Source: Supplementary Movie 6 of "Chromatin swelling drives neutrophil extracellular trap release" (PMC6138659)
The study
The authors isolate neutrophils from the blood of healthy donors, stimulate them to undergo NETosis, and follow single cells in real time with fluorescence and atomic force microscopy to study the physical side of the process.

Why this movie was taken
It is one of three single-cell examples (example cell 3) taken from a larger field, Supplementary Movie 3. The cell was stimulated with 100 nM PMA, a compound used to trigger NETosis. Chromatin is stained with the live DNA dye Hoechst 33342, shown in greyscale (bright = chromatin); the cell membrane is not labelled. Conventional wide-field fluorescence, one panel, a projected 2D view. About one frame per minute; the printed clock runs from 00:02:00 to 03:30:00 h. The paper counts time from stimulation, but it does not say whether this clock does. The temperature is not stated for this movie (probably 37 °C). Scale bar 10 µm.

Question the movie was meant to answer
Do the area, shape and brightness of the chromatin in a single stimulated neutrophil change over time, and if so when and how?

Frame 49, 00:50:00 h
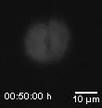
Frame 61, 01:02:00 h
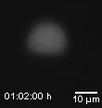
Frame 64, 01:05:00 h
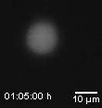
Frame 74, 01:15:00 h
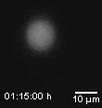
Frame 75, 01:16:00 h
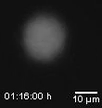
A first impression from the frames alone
The burst cloud nearly re-occupies the footprint the chromatin held before the cell rounded up. Seen: before contraction the chromatin is about 20 µm across. The cell then draws it in to about 12.5 µm, mainly from the side that became flat and from one neighbouring flank. At the burst the chromatin goes furthest over those two vacated sides and only 1-2 µm past the quiet edges. Within a few minutes its outline is close in size and position to the earlier one, offset by roughly 1 µm by eye. Inference: adhesive membrane, retraction fibres or cell residue left on the surface may guide or capture released chromatin, so the trap would inherit the footprint of the spread cell. This goes beyond a one-sided membrane gap, because two vacated sides and the final outline match.

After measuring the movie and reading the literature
Burst traps lean toward the cell's earlier position
In 23 of 38 neutrophils filmed bursting on one surface type, the DNA cloud moved to within 45 degrees of where the chromatin had lain before the cell rounded up, but it rarely refilled the old outline, and release toward the retracted side is already in the source paper.

The cause was not tested: no movie here combines membrane, adhesion and controlled footprints. What follows is about position and outline.

A PMA-stimulated neutrophil spreads its chromatin, draws it into a ball, then bursts. The first reader saw the cloud nearly refill the old outline and proposed guidance by surface residue.

In this cell the direction is right and the match loose. Contraction moved the chromatin centre 4.4 µm; at 01:19 the cloud had moved back 2.4 µm and was still 2.1 µm off. It went furthest over the vacated right and lower sides, stopped about 2 µm short on the right and passed the old edge by up to 3 µm at the top and left. Areas were equal for about two minutes as the cloud grew from 250 to 437 µm². Centred, the outlines fit no better than rotated ones.

The direction repeats. Clouds shift to within 45° of the old position in 16 of 26 bursts in Movie 3 (15 of 25 without this cell) and 7 of 12 in Movie 12; five of the 38 go the other way. Refilling does not: only 4 of 26 have area within 10% and centre within 2.1 µm, this cell among them. The median cloud recovers 27% of the displacement.

In the membrane-labelled Movie 1, two of five plumes point straight at the abandoned contact area, two lie at 45-58°, and one points away. Three PLL-g-PEG cells burst into large clouds without any spread footprint. Residue is not needed for a cloud, but a minor role is not excluded; the footprint does predict the shift better than the last minutes' displacement (R² 0.64 against 0.30).

The paper already reports release on the side of last and fastest retraction (Fig. 6, 17 cells), membrane left behind (Supp. Fig. 4) and area rising past its former maximum (Fig. 1b). Against a simple reading, spread-chromatin axis and release direction are unrelated here, although the paper relates membrane axis and rupture.

One remainder: cloud outline correlates with the same cell's earlier outline in 33 of 38 bursts, mean 0.44 in Movie 3 and 0.41 in Movie 12, near zero for other cells and lost on mirroring. But the rounded stage predicts it as well, it weakens at a tight threshold, and in the most displaced cells it is not significant. The paper's self-similar swelling (Fig. 2d) is a near relative. It is a lead, not a surface imprint shown.

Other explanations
1. Surface residue guides or captures chromatin (first reader). For: membrane is left on the substrate (Supp. Fig. 4); 4 of 5 Movie 1 plumes point within 60° of the footprint centre and lie 78-100% inside the whole-cell footprint; footprint beats recent displacement as predictor. Against: 1 of 5 leaves the other way with 38-44% inside; the return is usually partial; the old edge does not stop the cloud; 3 of 3 scored PEG cells, with no spread footprint, made clouds 1.5-2.7 times any earlier area, which shows residue is not needed for a cloud but does not test its direction. About 15% as main cause; a minor role is open.

2. A cell-specific outline axis that survives rounding and bursting. For: spread and cloud outlines, each about its own centroid, correlate within a cell: Movie 3 mean 0.44 against 0.01 for other cells (23 of 26 positive, p<5e-5); Movie 12 mean 0.41 against -0.01 (10 of 12 positive, p=0.0004); lost on mirroring about release direction (-0.11 and -0.04). Against: not special to the footprint stage, since the rounded cell predicts it about as well (0.41 against 0.45 in Movie 3; 0.37 against 0.41 in Movie 12) and early frames do too; falls to 0.30 at a 0.7 threshold; ellipticity correlation in the nine cells displaced >4 µm is 0.29, p=0.12; weak in the main cell (0.27). Whether chromatin, cell body or surface carries it is untested.

3. Coincidence of two similar discs: explains the size match in the main cell (about 80% for size), not the direction across cells.

4. Drift, blur, Hoechst brightening: drift too small; brightening and blur alter apparent size but should not give a cell-specific direction.

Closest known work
PMC6138659 (source, opened): release on the retracted side; same polarity, measured from membrane ellipses. Left over: the chromatin overlay and the outline axis after bursting. PMC6781793 (opened, passages): PMA NETosis rate independent of adhesion, spreading and stiffness; not position. PMC10418979 (opened, passages): "shoot" and "cloud" release forms; no comparison with the earlier outline in those passages. PMC10486724 (opened, passages): adherent membrane and fragment halo; not linked to NET position there. PMC7132277 could not be opened.

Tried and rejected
Fixed thresholds (Hoechst signal doubles). Old footprint as a growth limit (passed). Size as proof of inheritance: spread and cloud area correlate (Spearman 0.74), but DNA content or cell size could do this. Tighter own-centroid overlap: 0.763 against 0.744 rotated, a tiny gain. Four automatic Movie 3 events were dropped (clock digits, neighbours, or no usable spread phase). Three retained Movie 3 cells go the other way (nos. 25, 29, 38), as do two in Movie 12. Pairing with other cells rejects fixed optical astigmatism for the axis result.

